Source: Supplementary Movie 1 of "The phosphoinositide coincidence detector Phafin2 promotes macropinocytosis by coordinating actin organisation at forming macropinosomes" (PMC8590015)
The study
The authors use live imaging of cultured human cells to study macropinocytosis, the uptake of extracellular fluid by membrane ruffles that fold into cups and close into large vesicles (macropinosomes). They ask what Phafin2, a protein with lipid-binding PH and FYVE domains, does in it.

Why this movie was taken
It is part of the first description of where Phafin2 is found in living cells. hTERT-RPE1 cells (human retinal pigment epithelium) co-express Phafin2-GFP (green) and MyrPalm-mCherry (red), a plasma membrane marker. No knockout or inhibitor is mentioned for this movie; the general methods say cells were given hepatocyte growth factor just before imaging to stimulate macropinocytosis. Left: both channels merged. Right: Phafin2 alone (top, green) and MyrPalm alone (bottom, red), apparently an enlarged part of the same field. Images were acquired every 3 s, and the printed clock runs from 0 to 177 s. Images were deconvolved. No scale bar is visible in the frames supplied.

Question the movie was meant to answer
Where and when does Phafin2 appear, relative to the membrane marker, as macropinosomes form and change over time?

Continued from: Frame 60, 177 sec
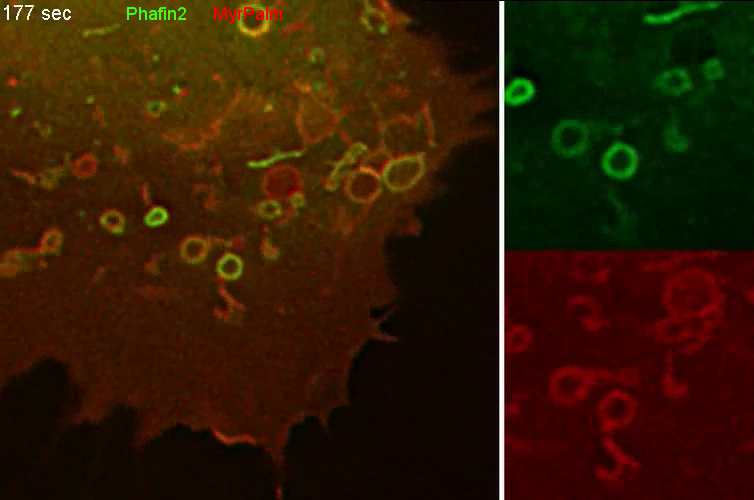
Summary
HGF-stimulated RPE1 cells typically use actin-driven ruffles to enclose fluid in macropinosomes. Here, MyrPalm-marked folds bend into cups and rings at the margin and behind it throughout the 177 s, and Phafin2 joins some of these membranes in two phases. At the ruffle, brief Phafin2 events appear at 6–24 and 33–42 s. One fold curls into a ring that looks closed by 57–60 s, lights up with Phafin2 at 72 s, peaks near 90 s and is nearly bare by 105 s. A neighbouring ring pulses from about 81 to 93 s, and a third, further inward, from about 81 to 105 s. All three regain Phafin2 slowly: the neighbouring ring from about 108 s, the first from about 138 s and the inward one from about 147 s, the neighbouring ring most strongly. A vesicle from a hook-shaped fold is in its first coat from 156 s to the end. The probable logic is a short-lived cue after sealing, then PI3P build-up as the vesicle becomes an early endosome. Lipids, actin and sealing were not imaged in this movie; other work assigns the first phase to PI3P and PI4P read together (PMC10178739) and the second to Vps34-made PI3P (PMC8325962).

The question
Phafin2 is weak on ruffles and open-looking cups, where cytosol may account for it. It then appears on individual rings, usually abruptly and roughly 5–18 s after apparent closure, stays about 12–50 s, leaves, and later returns more gradually and lasts. MyrPalm changes little, so Phafin2 is recruited to existing membrane. The bare gap varies, from about 10 s on one ring to over 30 s on two others. One paired vesicle breaks the pattern, gaining its coat over about 50 s and losing it over another minute. The key frames are 57–75 s (closure, first coat), 81–105 s (second ring, release), and 108–177 s (return). The movie answers where and when clearly for these vesicles, but only partly overall: the full two-phase cycle is seen in just three (two older vesicles lose a coat early and regain one), sealing is inferred from one plane, and the lipids and Phafin2's function are untested.

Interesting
1. Several vesicles are indented or angular during their first coat (84–96, 123, 165–177 s), while those in their second phase are mostly round. Cortical actin may squeeze young vesicles while Phafin2 is bound. Moderately sure of the shapes, unsure of the cause. Test: image an actin probe alongside Phafin2, and acutely inhibit actin or myosin.

2. From about 129 s, a Phafin2-rich strand beside the broad compartment smooths and straightens while its MyrPalm weakens. It grows partly out of crumpled membrane, and a large marginal compartment crumples into a similar Phafin2-rich outline at 159–168 s, so a collapsed macropinosome is plausible. Phafin2 also recruits JIP4 to recycling tubules on early macropinosomes (PMC8325962), so a sorting tubule remains possible. Low confidence. Test: fast volumetric imaging with JIP4 or sorting-nexin, PI3P and fluid-dye markers.

3. Touching compartments differ: in the marginal cluster one is brightly coated at 93–114 s while neighbours stay nearly bare, and the broad round compartment is bare at 177 s after carrying a modest coat from about 75 to 145 s. Each may seal separately, and a bare vesicle may be open or simply between phases. Fairly sure of the difference, less of the reason. Test: add and wash out a fluid or membrane dye to see which are open, with phosphoinositide probes.

